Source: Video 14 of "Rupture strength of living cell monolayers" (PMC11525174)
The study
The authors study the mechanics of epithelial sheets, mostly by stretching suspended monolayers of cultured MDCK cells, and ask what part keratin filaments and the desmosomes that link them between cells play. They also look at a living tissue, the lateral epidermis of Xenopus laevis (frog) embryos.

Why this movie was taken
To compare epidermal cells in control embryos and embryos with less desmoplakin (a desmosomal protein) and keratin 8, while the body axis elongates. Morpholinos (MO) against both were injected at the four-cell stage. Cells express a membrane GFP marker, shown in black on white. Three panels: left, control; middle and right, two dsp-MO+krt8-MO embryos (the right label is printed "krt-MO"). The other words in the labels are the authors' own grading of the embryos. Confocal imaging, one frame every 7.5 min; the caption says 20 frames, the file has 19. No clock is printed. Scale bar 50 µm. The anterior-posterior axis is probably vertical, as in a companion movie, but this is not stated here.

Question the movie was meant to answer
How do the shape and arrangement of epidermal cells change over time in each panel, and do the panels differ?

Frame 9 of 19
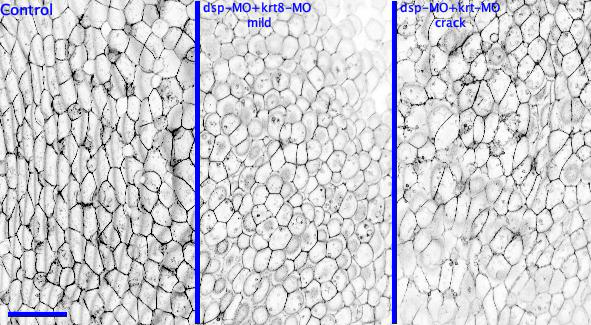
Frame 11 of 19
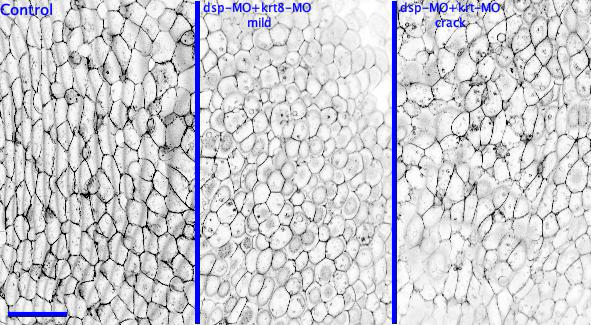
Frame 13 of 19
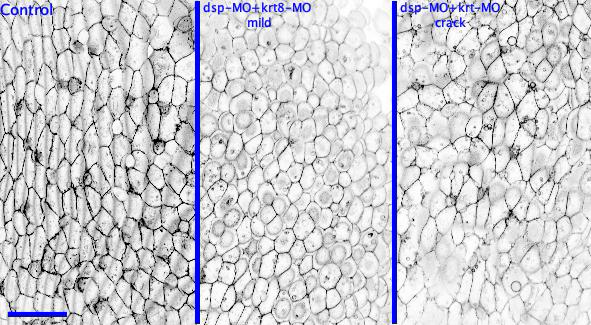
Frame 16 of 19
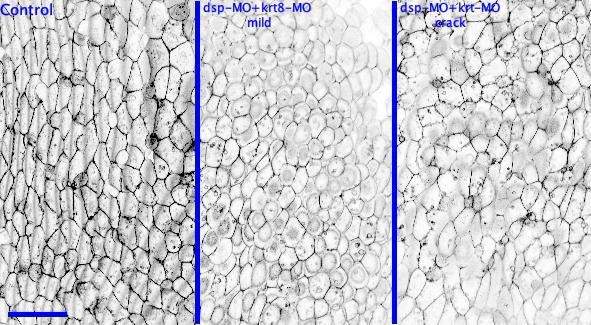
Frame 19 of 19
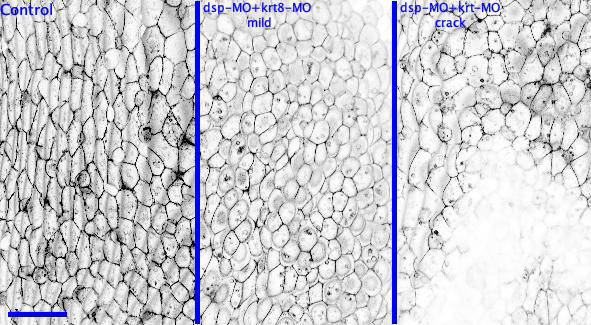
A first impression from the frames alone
Pale area opens within about 15 min with a rounded, arch-like margin and a faint lattice inside. Frames: the sheet is continuous in frame 16, its lower part is fainter in frame 17, a pale area with faint polygons appears in frame 18, and it is larger and paler in frame 19. The margin is a smooth arch of fairly ordinary, rounded cells. They are not drawn out toward the gap, and I see no dense rim like a purse string. Known: wounded embryonic epithelium commonly recoils and builds an actomyosin rim. Inference: three readings compete. The outer layer may have torn and exposed deeper cells. The outer layer may have detached and sagged while intact. Or the embryo may have tilted or buckled out of focus. A tear that keeps relaxed edges would be unusual, and could mean stress was low or had already dissipated in the depleted skin. The jump in sideways drift before the opening could be a precursor or the tilt itself.

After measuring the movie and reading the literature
"Crack" in frog skin dims; cells stay put
In the one embryo labelled "crack", a patch of frog skin fades within about 15 minutes, but the same cell pattern can still be matched in place as it fades and the surrounding cells do not pull back, so these frames look more like a sheet leaving the imaged depth than a gap pulled open, though depth could not be tested.

The deciding test, where the skin lies in depth, cannot be run on this projected movie, and this is one event in one embryo. What follows limits how the clip can be read; it does not establish a mechanism.

Frog embryos depleted of desmoplakin and keratin 8 are reported to have fragile skin that cracks as the body elongates. The right panel of Video 14 is the live example. The first reader saw a rounded, quiet edge and a faint lattice in the "crack" and offered three readings: tear, sag or loss of focus.

The pale area is real. Low-contrast tissue rises from 3-9% of the panel in frames 11-17 to 20% and then 36%, while neighbouring tissue keeps its signal and the other two embryos do not change. Frame 17 is barely affected.

If the sheet had been pulled open, its cells should part at the edge and other cells should show through. Instead, 12 of 12 separate pale-area templates keep the sheet's displacement from frame 17 to 18, and 14 of 14 from 18 to 19, against 19% and 7% when unrelated tissue is put in their place. The sheet changes area by about 1% or less, while planted stretches are detected. The edge advances over cells that stay where they were, and cells beside it move outward no more than distant ones. With no sign of a free edge, a missing purse string needs no explanation.

Some results point the other way. Matching frame 17 directly to 19 succeeds in only 8 of 14 templates. Fewer membrane ridges are kept from 18 to 19 in the pale area (0.57) than in bright tissue (0.77), although chance is lower too. The last strain value is slightly above zero. Frame 19 is blurred by compression, whose effect I could not test. Loss of an outer layer over a lasting deep lattice is disfavoured by ridge persistence from 17 to 18 (0.71 against 0.76) but not excluded.

I infer that the sheet left the imaged depth, by sagging or by movement of the embryo in soft mounting medium. A faint lower field from the start and a sharp island of the same cells fit this but do not prove it.

The paper cites this panel as a crack. Its still example also shows dim outlines and nuclei in the gap. Zebrafish lacking keratins do rupture, so fragility is not in doubt here. This clip alone, up to its last frame, does not demonstrate a tear.

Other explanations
1. Tear whose edges draw back, baring deeper cells (authors' label), about 10%. For: label, Ext. Data Fig. 8c, sharp edge. Against: same lattice before and after, no retraction, strain about 1% or less.
2. Outer layer lost in place over a deep lattice already seen in the projection, about 10%. For: two skin layers exist; some details differ between frames 17 and 18. Against: old ridges are kept in 17->18 almost as in bright tissue (0.71 vs 0.76; chance 0.41 vs 0.46), where loss of a layer should remove many (only matched templates enter). Not excluded.
3. Light blocked by material above (debris, shed cells), about 10%. Would dim in place; no object seen; untested.
4. Loss of GFP or lysis in place, about 5%. Untested; fast for a membrane label.
Separate caution, codec ghost: could contribute to frame 19 (visible blocks, contrast about 5 grey levels) and could not be tested, as the coded file is not available. Less likely in frame 18 (about 14 grey levels, readable outlines). Bleaching: excluded, neighbours keep their signal.

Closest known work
Nearest: PMC11525174 (opened), the source, same event called a crack. Left as new: only the measurement, in this one clip, that cells keep place under the pale area and its edge does not retract. PMC13377027 (passages opened): zebrafish keratin 4/8 loss ruptures the enveloping layer, and flows after ablation stay near the wound; other species, reported ruptures; limited recoil there is a caution against reading a quiet edge as no tear. PMC3800127 (passages opened): Xenopus Par6b depletion, epidermal cells dissociate and shed at late tailbud; other gene and stage. PMC6994656: abstract only; epidermis regeneration, not the same event.

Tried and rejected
Drift as a specific precursor; bleaching or display scaling; unrelated deeper lattice (synthetic refill); retraction (planted stretch). Video 2 as a true-tear control: unusable, the focus plane jumps at frame 68. Not settled: direct 17->19 identity (8 of 14; 55-58% of overlapping templates). One script failed and was rerun. Eight literature searches.

